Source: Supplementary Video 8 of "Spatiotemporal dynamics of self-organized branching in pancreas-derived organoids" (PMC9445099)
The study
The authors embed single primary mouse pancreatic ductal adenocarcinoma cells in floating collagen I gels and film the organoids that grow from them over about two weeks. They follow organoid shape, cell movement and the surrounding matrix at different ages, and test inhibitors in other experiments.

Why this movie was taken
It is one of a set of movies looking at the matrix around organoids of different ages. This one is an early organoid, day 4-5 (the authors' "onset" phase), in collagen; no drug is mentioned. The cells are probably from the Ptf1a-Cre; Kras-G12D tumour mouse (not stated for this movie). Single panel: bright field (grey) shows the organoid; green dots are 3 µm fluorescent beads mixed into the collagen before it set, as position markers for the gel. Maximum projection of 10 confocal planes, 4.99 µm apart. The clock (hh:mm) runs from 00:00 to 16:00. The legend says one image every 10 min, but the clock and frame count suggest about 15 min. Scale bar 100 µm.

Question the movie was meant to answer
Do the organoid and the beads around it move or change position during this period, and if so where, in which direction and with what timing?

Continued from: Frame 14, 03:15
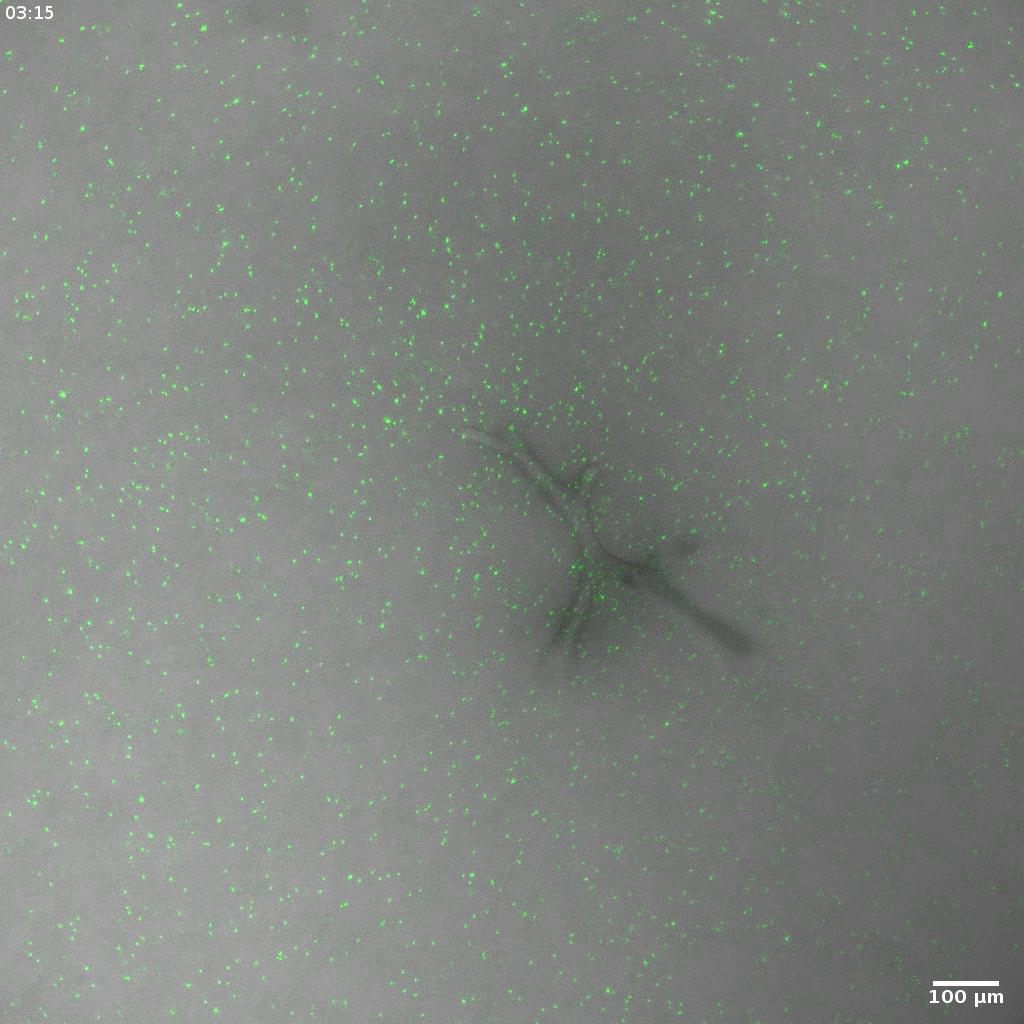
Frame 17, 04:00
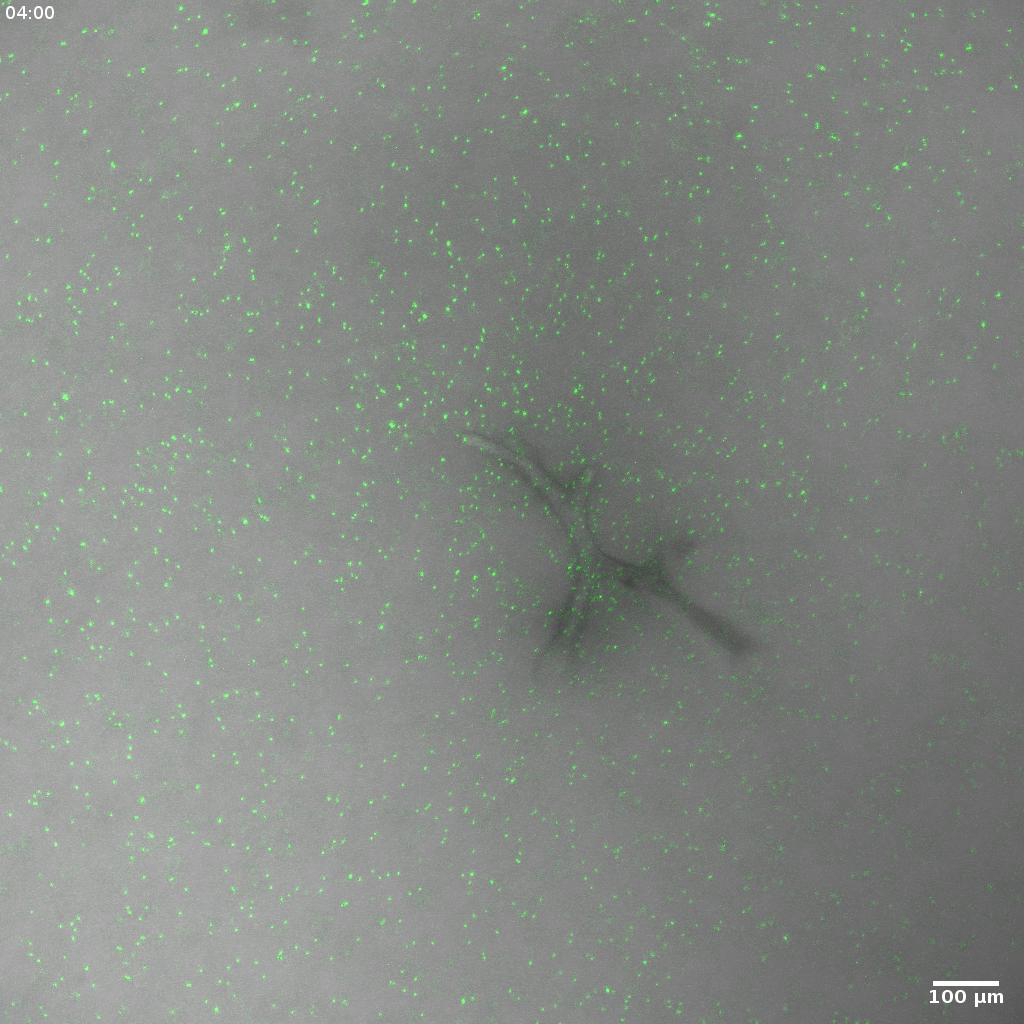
The colony still draws collagen inward, but slowly, and the pull is again strongest ahead of the chain arm, as local traction would produce. Over 45 minutes, beads just beyond the chain tip move about 8-9 µm toward the colony at a fairly steady pace, against roughly 5 µm at the far left and only 1-3 µm in the lower left. Beads above sink 3-5 µm, those at the far right move 2-3 µm inward, and those below barely move. The broad settling therefore seems to be fading faster than the pull near the chain, although the lopsided motion could still include some downward drift.

The chain tip sinks about 5 µm with its gel but is not carried inward with the beads. Its cells may be extending just enough to offset the hauling, so the outward reach suggested at 03:15 has not grown into invasion. The other arm ends stay in place, and the sharper outer lower prong probably reflects focus.

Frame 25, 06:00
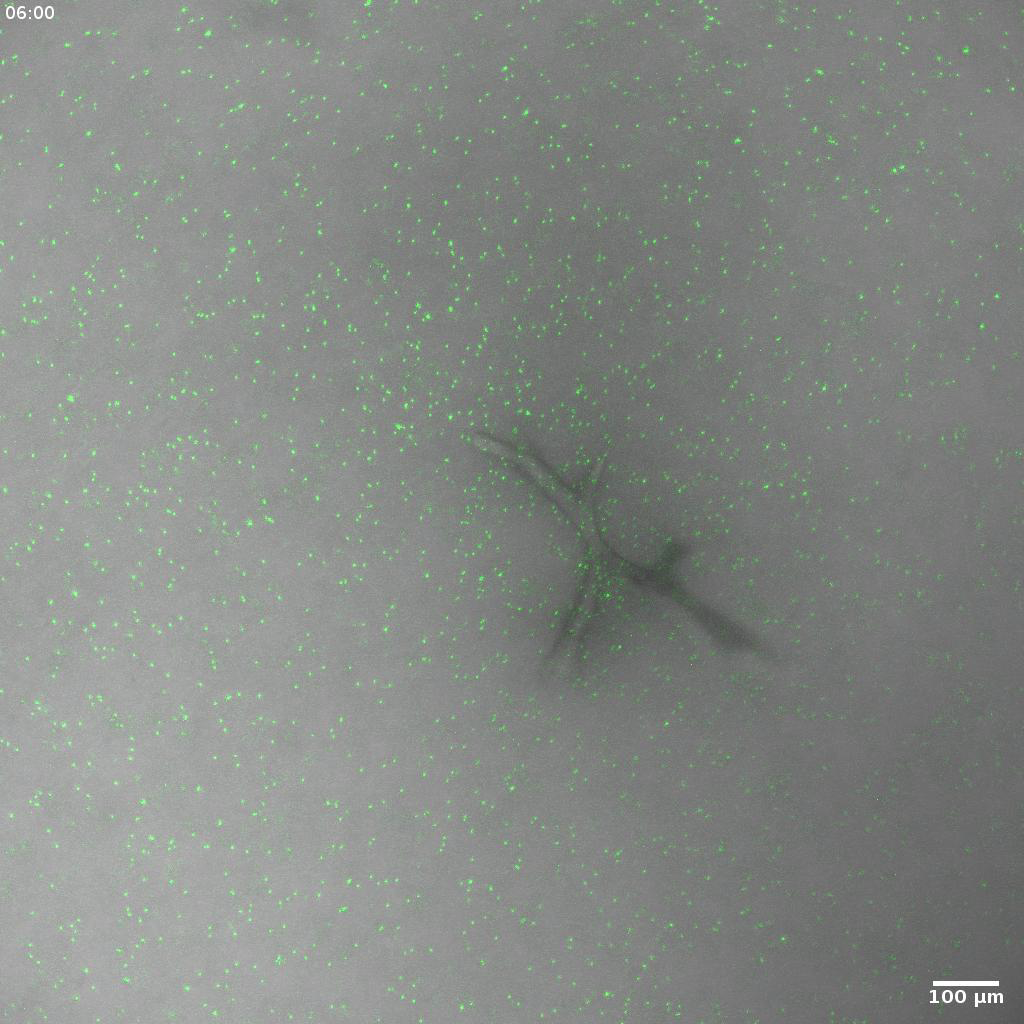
The colony now shifts as a unit toward its long right arm, as if that arm were winning a tug-of-war between arms anchored in the collagen. The order fits this reading. The right arm's end grows a thin taper first, about 30 µm farther out between 04:15 and 05:00. The gel on the chain side then moves about 5 µm the same way by 05:15, and the hub, chain shaft and lower arm follow by 9-14 µm, mostly between 05:15 and 06:00. The taper therefore precedes the shift and is not produced by it, which makes it the best candidate so far for cells advancing and pulling, though focus could add to it.

Over two hours the beads beyond the chain tip, at the far left and beside the hub all move about 6-9 µm toward the right arm, whereas those at the far right move only about 2 µm the opposite way and the lower left hardly moves. The chain-side gel thus moves as a broad block with no clear near-to-far gradient, so traction carried through fibres and slow drift of that part of the gel both remain possible.

The chain straightens as a strand under tension would. The short branch straightens and points about 20 µm farther outward, but its earlier reversals make lasting growth uncertain.

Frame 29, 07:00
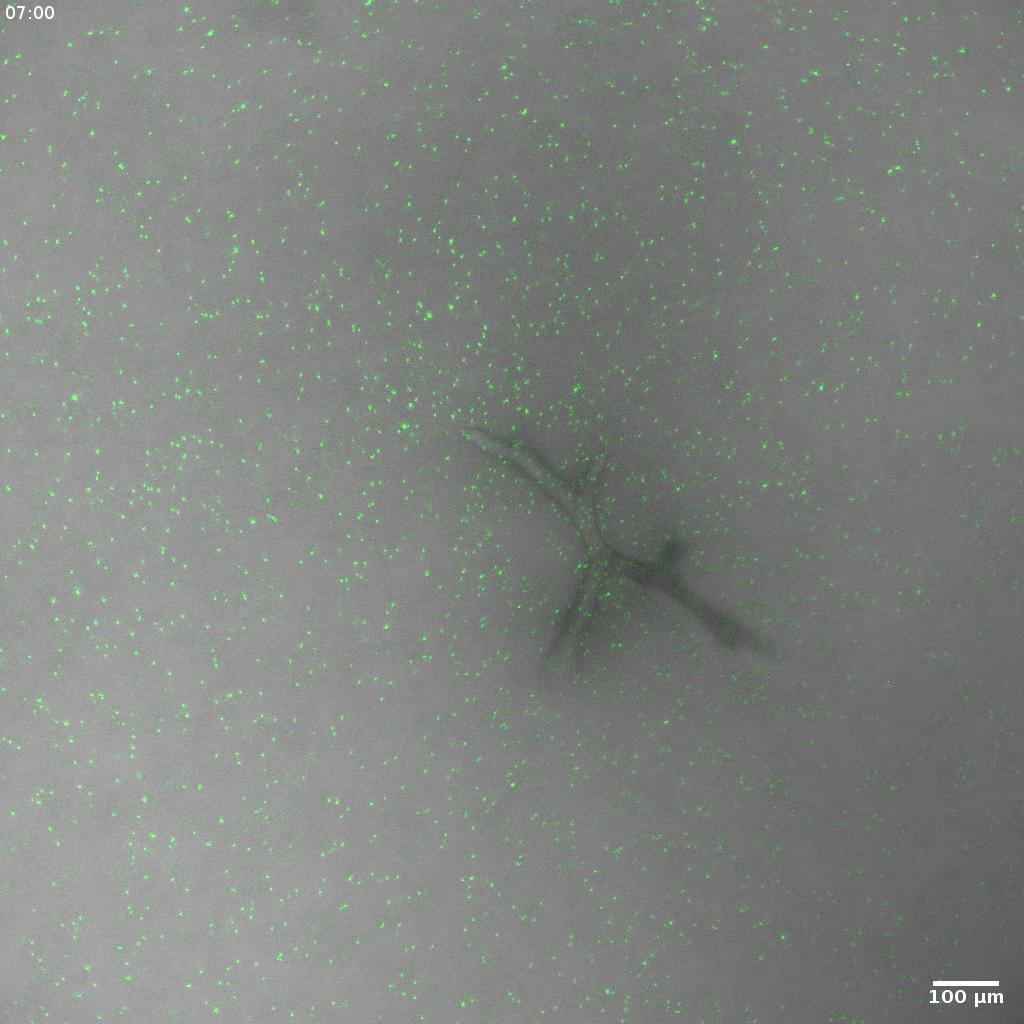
The chain arm stops yielding and reaches outward again, so its leading cells are probably extending along collagen that the colony is pulling in. Over the hour the tip becomes a thinner point roughly 10-15 µm farther out, partly within the first 15-30 minutes and partly at the end, while beads just beyond it move about 8 µm toward the colony. This opposition is hard to explain by gel drift, though a tilt into focus could still add apparent length.

The gel now converges from both sides: beads at the far left move about 6 µm inward, those at the far right about 4-5 µm, and those below rise about 3 µm. The weak near-to-far gradient means broad gel contraction or settling still contributes.

The right arm's end keeps its taper but gains no ground, and the chain bends again. The one-sided tug-of-war I proposed at 06:00 was therefore brief at most. The short branch turns blunter without net advance.

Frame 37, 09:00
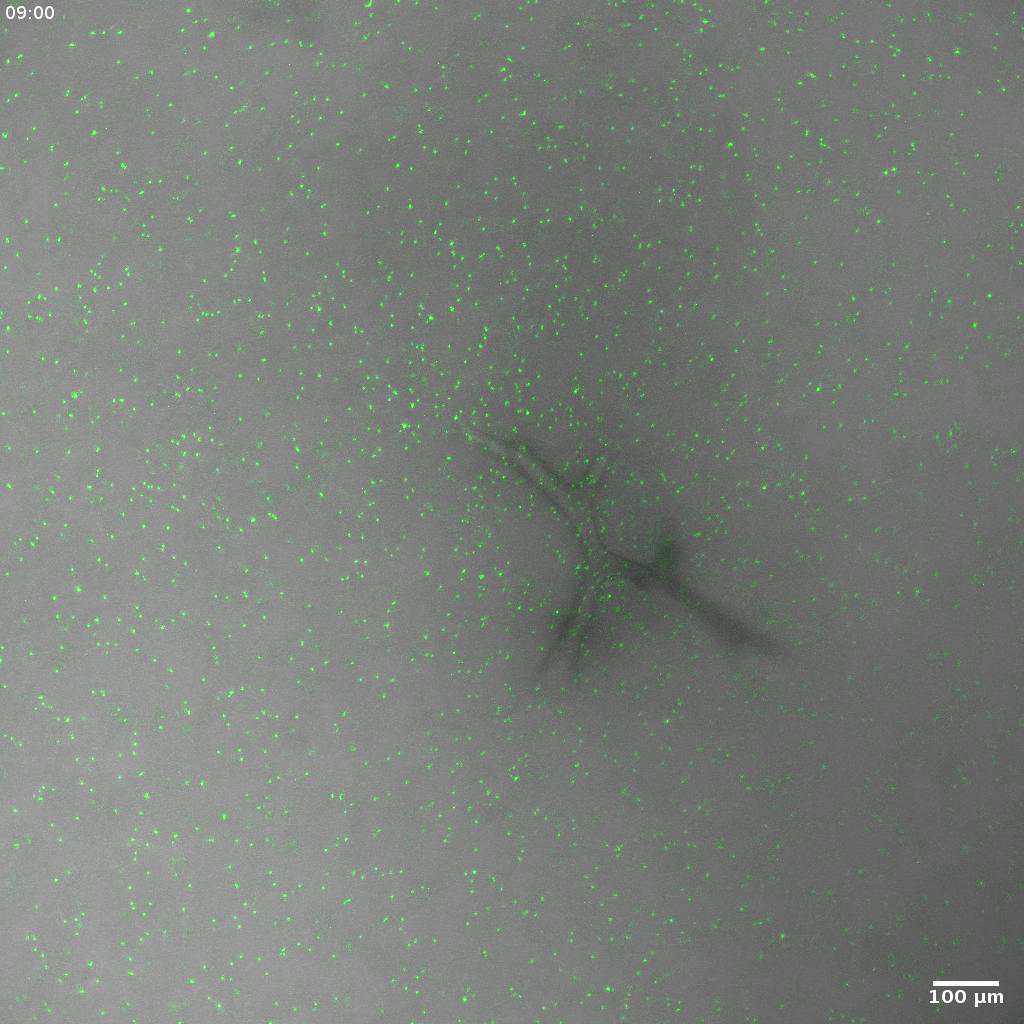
The right arm is now the part that invades: its leading end lengthens gradually as a thin, faint taper, about 20-25 µm farther from the hub over two hours. Beads at the far right move about 5-6 µm the other way, toward the colony, so gel drift cannot have carried the tip forward. Its leading cells are probably extending along collagen fibres, perhaps with local digestion, although the arm stays blurred and a tilt could add some length.

On the chain side the pull has nearly stalled. Beads beyond the chain tip shift 3 µm or less, and those farther left about 2-3 µm. The chain tip retreats roughly 10-15 µm by 07:45, then regains its reach as a fainter point, so the extension I described at 07:00 was a fluctuation or a focal change rather than steady invasion.

The hub and short branch hold their places. The knob on the right arm becomes narrower and more upright, perhaps by cell rearrangement or tilt, and the lower prongs look sharper without clear growth.

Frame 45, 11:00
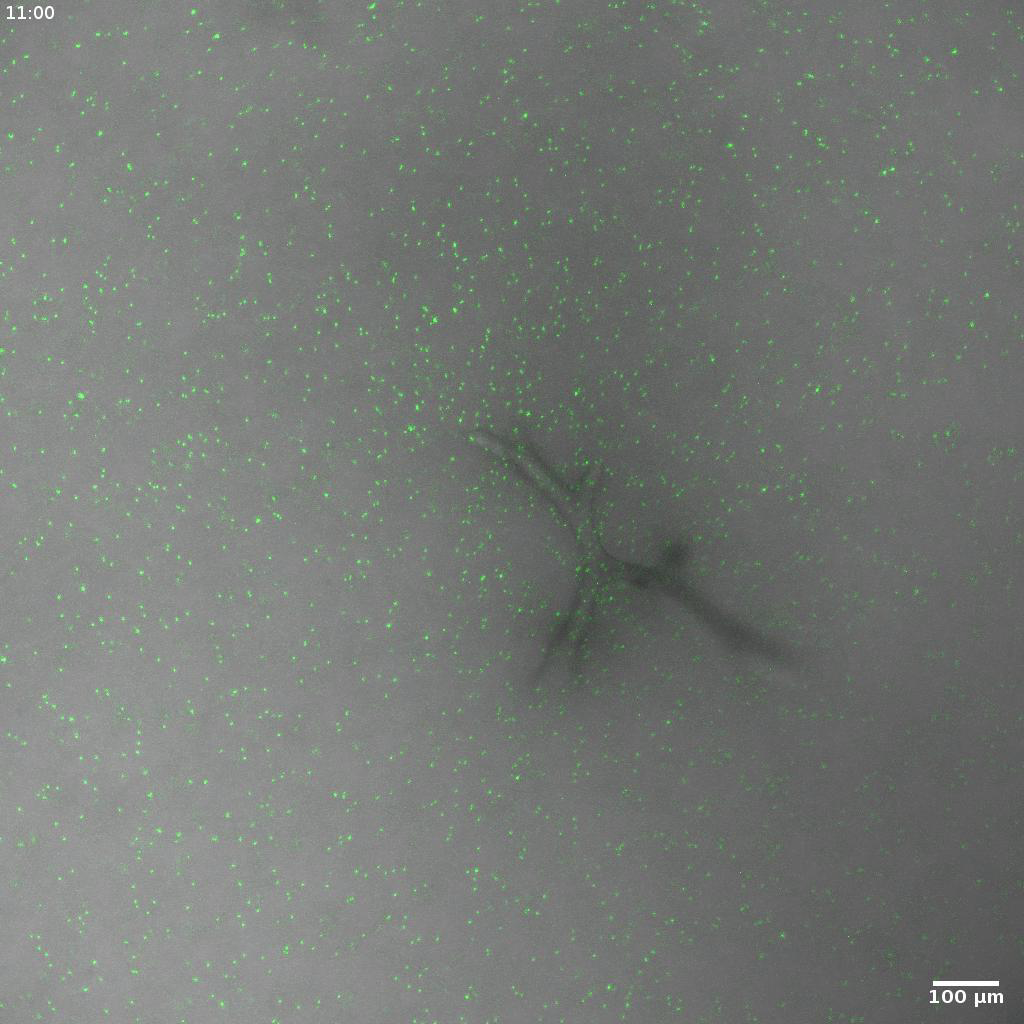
The pull on the chain side picks up again after its near-stall, so the stall noted at 09:00 was a pause in the colony's traction rather than its end. Beads just beyond the chain tip move about 10-11 µm toward the colony over two hours, against 7-9 µm at the far left. Those at the far right move 3-5 µm the opposite way, and beads below rise about 3-4 µm. Opposed motion shows that the gel is contracting, not merely drifting, but the weak near-to-far gradient leaves room for drift or settling in its lopsidedness.

The chain tip loses its faint point and becomes blunter, ending roughly 15-20 µm closer to the hub. Its cells are probably carried in with the fibres they grip while the leading protrusion shortens or leaves focus.

The right arm keeps its reach against incoming gel. Its distal part looks more solid, perhaps as cells follow the leader, but its faint end gains little. The knob broadens and leans outward again, so its earlier narrowing was not lasting.

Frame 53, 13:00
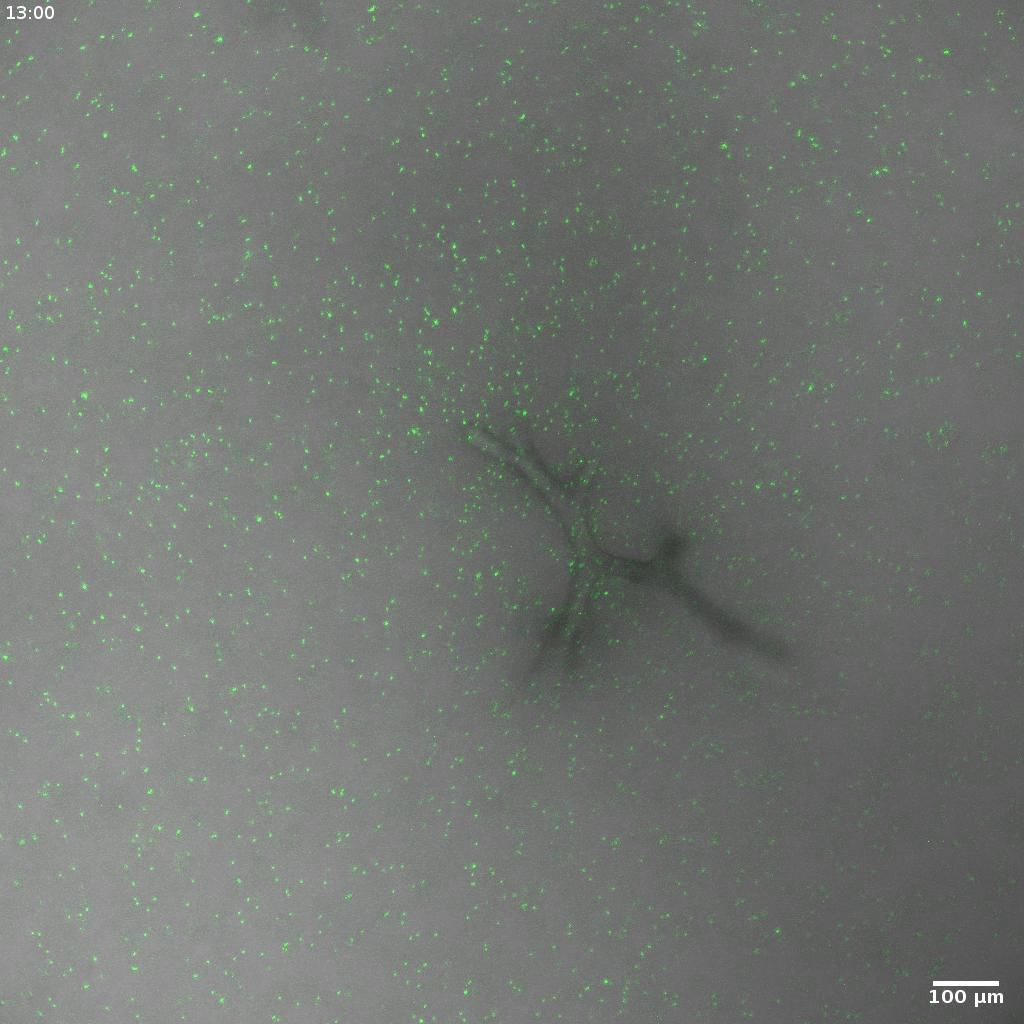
The gel's convergence on the colony strengthens: across the field it shortens by about 1.4% over two hours, the fastest two-hour rate since the third hour. Beads at the far right and above the right arm move about 9-12 µm toward the colony, against 3-7 µm from the left, including those just beyond the chain tip, and beads below rise about 7 µm. The right side appears to move more partly because the whole field, colony included, slides several micrometres toward the chain side, largely around 11:45-12:15. This is drift of gel or stage on top of real contraction, so stronger pulling by the right arm is not shown.

The right arm's end moves inward by about 10 µm with its gel, mostly between 11:30 and 12:00, so the invasion I described at 09:00 has paused. The hub shifts slightly toward the chain side, while the chain tip holds its place and the shaft bows, as would happen if the colony were less stretched between its arms.

A thin strand now diverges from the chain's upper flank, clearer from about 11:45-12:00. It could be cells splaying out as a second file, or an existing process coming into focus.

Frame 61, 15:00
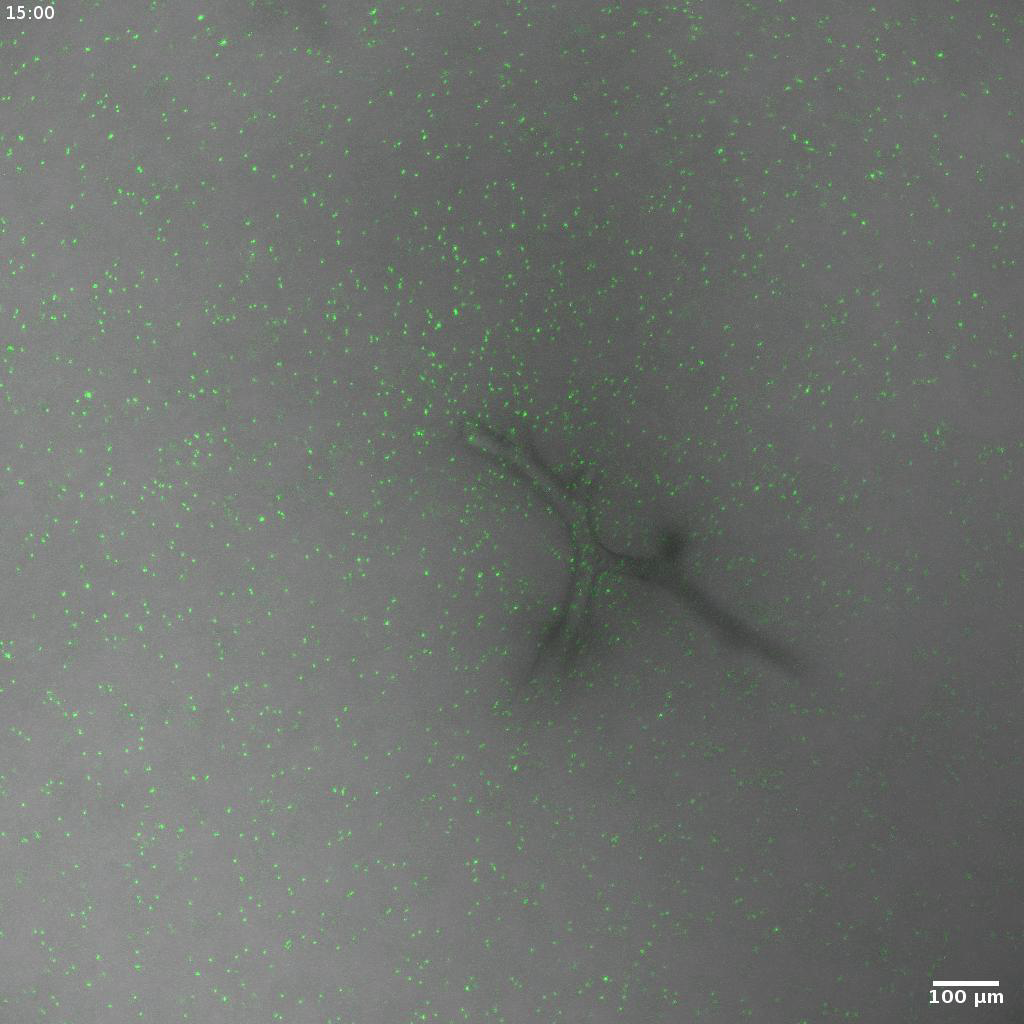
The right arm resumes invading while the gel converges on the colony from all sides. Its leading end moves roughly 20-30 µm farther out, mostly in the first hour, and then holds. Beads at the far right move about 6-9 µm inward, so the pause at 13:00 was temporary. Its leader cells are probably extending along fibres while pulling on them, although blur leaves some doubt about the true gain.

Beads just beyond the chain tip move about 9 µm toward the colony, those at the far left 5-8 µm, those above sink 3-8 µm, and those below rise 3-8 µm. This more balanced convergence argues against whole-gel drift and fits cell traction, with gel shrinkage still possible. The chain tip does not follow its beads inward.

The chain's second strand persists, favouring a real process, but does not lengthen. The knob becomes rounder on a fainter neck, perhaps by tilting, since separation is unproven. The paler interiors of the chain and lower arm do not establish a lumen, because defocus can give paired dark edges.

